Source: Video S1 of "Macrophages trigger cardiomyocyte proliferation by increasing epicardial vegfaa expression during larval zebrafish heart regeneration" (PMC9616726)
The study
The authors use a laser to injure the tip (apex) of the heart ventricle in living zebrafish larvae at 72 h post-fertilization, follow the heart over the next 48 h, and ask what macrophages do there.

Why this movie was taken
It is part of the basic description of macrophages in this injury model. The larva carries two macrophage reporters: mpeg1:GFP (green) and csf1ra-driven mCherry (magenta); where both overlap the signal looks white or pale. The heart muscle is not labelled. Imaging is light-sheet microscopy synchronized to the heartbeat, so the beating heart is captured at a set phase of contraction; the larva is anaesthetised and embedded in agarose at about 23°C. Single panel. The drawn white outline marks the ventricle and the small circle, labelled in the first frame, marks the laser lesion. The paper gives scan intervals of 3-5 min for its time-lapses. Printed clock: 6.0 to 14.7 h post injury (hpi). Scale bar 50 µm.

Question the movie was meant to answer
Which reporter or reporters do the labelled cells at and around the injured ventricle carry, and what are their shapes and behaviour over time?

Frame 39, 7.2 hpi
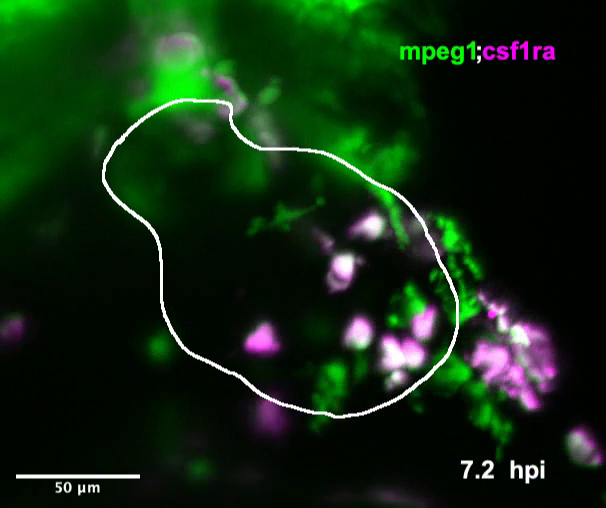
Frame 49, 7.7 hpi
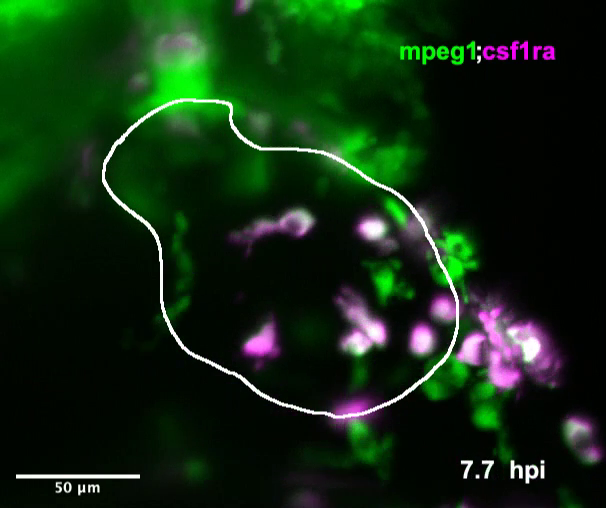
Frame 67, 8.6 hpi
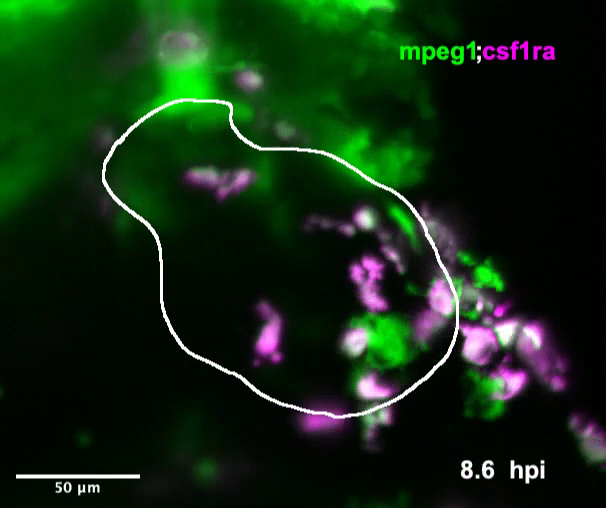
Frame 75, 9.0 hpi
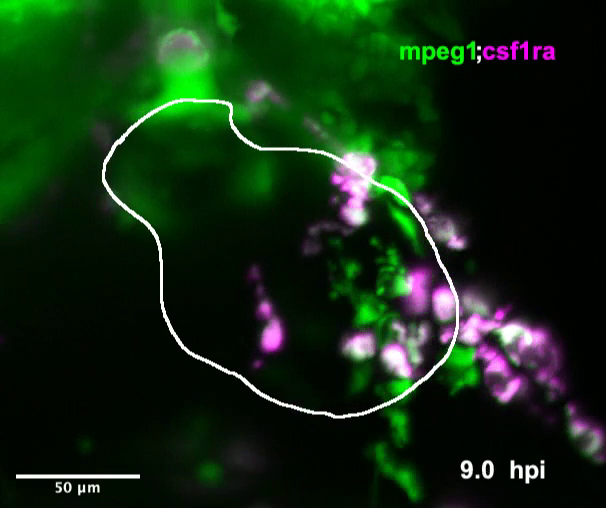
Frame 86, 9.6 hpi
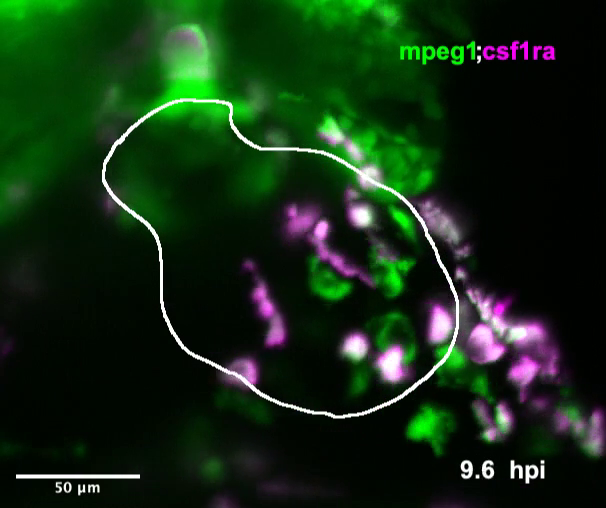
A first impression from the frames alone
Two smooth, spindle-shaped mpeg1-only bodies do not move for hours. Seen: a bright spindle about 10-12 µm long under the outer wall keeps its place and outline from about 7.4 to 14.7 hpi. A dimmer leaf-shaped mpeg1 body beside the lesion is recognisable from about 6.1 hpi to near the end. Neither has evident csf1ra. Other mpeg1-dominant cells turn ragged, hollow and compact around them, so the mpeg1-only class contains a static subset that the notes do not describe. Inference: these may be tissue-resident cells wedged in the wall or trabeculae, reporter expression in a non-macrophage cell of the wall, or bright fixed tissue. They could inflate the count of 'mpeg1-only macrophages'.

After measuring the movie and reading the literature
One green cell moves in, then parks
In one injured larval fish heart, one of two motionless green bodies was seen sliding about 13 micrometres into place along the heart wall before staying put for over six hours, while the other, much fainter one was visible from the first frame and cannot be identified.

The reader saw two smooth green bodies that stay still near the injured ventricle while other labelled cells move. Both are in the pixels, in one larva, but they have different histories.

The bright spindle under the outer wall (A) holds its place from about 8.2 to 14.7 hpi: 1.5 um rms over 132 frames, about 12-13 um long, green saturated and red about 5 of 255. It was not there at the start. A ragged green strand lies along the wall first; then a brighter body comes down the same path and stops. Tracked backward, successive masks overlap by at least 0.77 in the frames printed from 70 to 36, over about 14 um. A reference cell elsewhere shifted only about 2 um. So A is best read as a motile mpeg1+ cell, probably a macrophage, that moved in and parked. This argues against fixed tissue. It does not show recruitment: before frame 36 the track merges with bright tissue, so A may have come from close by. The body also dims in frames 52-56 and a stricter threshold loses it once, so an exchange of cells is unlikely but not excluded.

The dim leaf (B) is visible in the first frame and recognisable to the end, though bright cells hide it for much of frames 27-44 and strict matching accepts only 92 of 175 frames. It brightens, as do other green regions. Weak reporter in a wall cell, autofluorescence or a resident macrophage all remain possible.

Stillness is not special to mpeg1-only cells: in the same movie a csf1ra-only cell stays within 1.3 um rms for over two hours and then leaves, and a pale double-labelled cell also dwells. A ragged green cell covering roughly 55 um shows that the measurement sees movement.

The pattern did not repeat: the one other movie where a persistent mpeg1+ body could be sought shows none inside the ventricle.

The paper reports no overt difference in shape or behaviour between subsets, a stellate-to-round change, and csf1ra+ macrophages lodged beneath the epicardium. A csf1ra-low cell that parks fits that picture. About two mpeg1-only cells are counted per injured ventricle at 6 hpi, so a body such as B could matter in one larva, but A was not yet in place at 6 hpi, and inflation of the counts is untested.

This is one cell in one larva. Uninjured siblings with both reporters, a wall label and photoconversion of A would decide its origin.

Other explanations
1. A was resident or fixed at that spot throughout: against, site low early and body tracked in. About 5%. A local macrophage that merely shifted 13-14 um is NOT excluded and is included in the best explanation. 
2. Heart motion or cardiac phase carried a pre-existing body into view: against, references move about 1-2 um; for, references lie elsewhere on the heart and local wall deformation was not measured. About 12%. 
3. One cell replaced by another during f52-56: for, dimming and the broken track at threshold 190; against, overlap at threshold 140 stays high. About 8%. 
4. A is an mpeg1-labelled neutrophil: such a subset is reported at this wound (PMC7604347); against, 6.5 h still (general knowledge). About 5%. 
5. Stillness marks the mpeg1-only class: against, a csf1ra-only and a pale double-labelled cell are also still for hours. 
6. A and B ride the wall together: mixed, x correlation 0.68 (circular-shift p 0.04), y -0.19 (p 0.58).

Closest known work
PMC9616726 (source, opened): nearest. Same movie; reports subsets, stellate-to-round change and macrophages lodged under the epicardium (Figs S1e,f, 6F). Left as new: one csf1ra-low cell followed in time from moving to parked. 
PMC7604347 (Kaveh 2020, opened in passages): nearest other paper; same laser injury, local and distal recruitment, macrophages that meander more after injury, reverse migration, mpx+mpeg1+ neutrophils. The passages read do not describe hours-long parking. 
PMC7237208 (Kuil 2020, opened in passages): branched mpeg1+ skin cells stay in place over 3 h; csf1r-independent metaphocytes are motile and appear from about 15 days, so not a match. 
PMC8601713 (opened in passages): no static cells in those passages. 
PMC5946803 and PMC10411971 (not opened, search openings only): migratory-to-sessile macrophages in tumours; resident macrophages in adult zebrafish heart regeneration.

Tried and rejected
Narrowed on re-check: 'recruited' is dropped for A, since its track starts at bright tissue and its origin is unseen. A and B as one class: rejected, they differ in brightness and history. B brightening as reporter gain: rejected, other green regions rise. The first csf1ra-only track locked on the drawn outline and was redone with it masked. Valve-ring drift returned all zeros, probably also outline-locked, and deep-spot drift was erratic; neither used. Fixed-position template scores fall in about f129-165 because A shifts a few pixels and neighbours intrude; not read as leaving. mmc4 as an autofluorescence control for B: weak, different transgene and opposite trend.

